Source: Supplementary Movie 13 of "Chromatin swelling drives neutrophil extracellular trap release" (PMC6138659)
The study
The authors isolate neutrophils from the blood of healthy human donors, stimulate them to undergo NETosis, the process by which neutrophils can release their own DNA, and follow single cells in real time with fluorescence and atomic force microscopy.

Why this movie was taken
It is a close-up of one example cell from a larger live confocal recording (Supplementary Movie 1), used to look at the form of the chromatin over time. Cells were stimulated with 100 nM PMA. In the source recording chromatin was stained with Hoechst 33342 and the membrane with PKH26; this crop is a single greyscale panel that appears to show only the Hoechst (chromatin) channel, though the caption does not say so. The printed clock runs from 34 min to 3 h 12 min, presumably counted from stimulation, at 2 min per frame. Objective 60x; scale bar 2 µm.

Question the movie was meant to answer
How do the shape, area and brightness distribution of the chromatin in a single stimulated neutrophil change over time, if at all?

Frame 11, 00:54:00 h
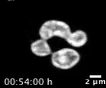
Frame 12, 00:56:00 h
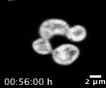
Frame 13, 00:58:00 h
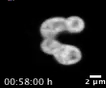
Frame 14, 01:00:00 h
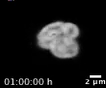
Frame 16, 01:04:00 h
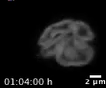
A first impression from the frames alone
Chromatin first swells like a cross-linked gel: the domain pattern is enlarged, and only melts later. Seen: at 1:04 the area is nearly twice that of 1:02 (notes), yet slit-like pale pockets, ribbons, lobe borders and the round clump can be matched to features at 1:00. Pale pockets widen more than ribbons. By 1:10 these features have largely faded. Inference: a connected chromatin network takes up fluid within about 2 min while its contacts hold, and those contacts dissolve over the next several minutes. Size increase and loss of heterochromatin pattern would then be two separate steps, perhaps with different chemistry (charge or osmotic swelling, then proteolysis or citrullination). A single decondensation step would be expected to erase the pattern as it enlarges.

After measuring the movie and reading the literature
Nuclear pattern survives swelling, then fades
When a stimulated neutrophil's DNA suddenly swells, the lobes and folds of the nucleus stay recognisable in 3 of the 4 cells measured and blur out within minutes, which the source paper already shows for this same cell; a separate later 'melting' step is seen in only 2 of 4.

First, what is missing or went against the idea. Whether chromatin contacts hold and then dissolve cannot be tested in single-plane films taken every two minutes. Of four cells measured, all from one recording, a later loss of pattern at constant area appears in two. In a third, Movie 2, the pattern fades in step with growing area, the first reader's own refuting condition; the fourth, Movie 14, is undecided.

The descriptive core is sound for this cell. A neutrophil nucleus is a chain of lobes. These draw together until 1:02, and within the next step chromatin area nearly doubles (1098 to 2060 pixels) with unchanged summed signal. After scaling and affine fitting, the pattern at 1:00 matches that at 1:04 with r about 0.8, against at most 0.56 for rotated or mirrored copies; the match from 1:02 is weaker (0.60-0.69 against 0.54). Correlation with 1:04 then falls to about 0.84 at 1:08, 0.6 at 1:10 and 0.35, chance level, at 1:16, as area levels off and shrinks.

Pattern is carried through swelling in 3 of 4 cells: this one, Movie 15 and Movie 2 (few valid nulls). It fails in Movie 14, whose lobes persist but whose fine pattern is at chance. 

Contrast also falls before the jump in 4 of 4 cells, and clearly returns with swelling in 2 of 4. So pattern loss is not simply 'later'. Nuclear rounding and defocus probably contribute: edges soften, although blurring a shrunken 1:04 image did not fully reproduce the low contrast. 

Much of what persists is lobe borders and folds. A dense polymer that expands faster than it mixes would look the same as a cross-linked gel. Shape-preserving swelling is therefore seen; a gel, melting contacts and two chemistries are untested.

The paper already reports the main point. Fig. 2d shows this very cell, and its legend says the original shape remains recognisable, especially from t1 to t2, and calls the swelling isomorphic. Late-phase STED is described as almost uniform, and the model is passive entropic swelling after enzymatic priming. Outside NETosis, isolated nuclei swollen in low salt also keep their pattern. What remains is a measured decay and a contrast dip in four cells, too little without z-stacks to call new biology.

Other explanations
1) Viscous lag without cross-links: a dense polymer expanding in minutes has no time to mix, and fading is continued dilution or diffusion. About 50%; Movie 2, where fading tracks area, fits this at least as well as a gel. Not separable here. 
2) Optical masking before t1: rounding thickens and defocuses the nucleus (edge sharpness 0.43 to 0.24; sum -43%), and swelling spreads folds above resolution. Likely contributor to the low contrast at 1:02 (60%). Against as sole cause: f16 shrunk to f15 size and blurred by 2.5 px keeps CV 0.122 vs 0.095 observed. 
3) Different optical plane at 1:04 with no correspondence: 7%; argued against by r 0.78-0.80 vs nulls, though axial shifts cannot be excluded. 
4) Dimming, noise or compression causing the fade: 15%; contributes after f20, but adjacent-frame r of 0.88-0.95 argues against it for f16-f19. 
5) Two chemistries for swelling and melting: no evidence here; 7%.

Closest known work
Nearest: PMC6138659 (source; passages and figures opened). Same: this very cell, isomorphic swelling, near-uniform chromatin late. Different: no texture measurement. Left as new: only a measured texture decay and the contrast dip at t1, in 4 cells. 
PMC8933507 (opened by passages): low-salt swelling of isolated nuclei preserves genome topology, and a photoconverted pattern returns on recontraction. Same: pattern elastic under large swelling; differs: reversible, isolated nuclei, no NETosis. 
PMC9813678 (opened by passages): expansion microscopy of neutrophil nuclei and NETs, dense granules in chromatin; fixed and gel-expanded. 
PMC3463874 (abstract only): PAD4 and heterochromatin decondensation. PMC7132277 and PMC2063942: tried, not available, not compared; they may already describe pre-rupture homogenisation.

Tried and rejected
Splice or repeated frames at 1:02-1:04: rejected, Movie 1 shows the same cell making the same transition, though with 1714 px at the same printed 1:02 against 1098; the movies are not identical exports, cause unknown, so timing is uncertain by up to a frame. Global gain change: rejected, other cells stay bright at 1:04. Movie 1 to Movie 13 cross-registration gave only 0.45-0.65, so it is no independent replicate. A check printed nothing; a check stopped early, completed by checks. Fit 13->14 failed; 4 of 6 Movie 2 nulls failed for each of 16->18 and 16->19.

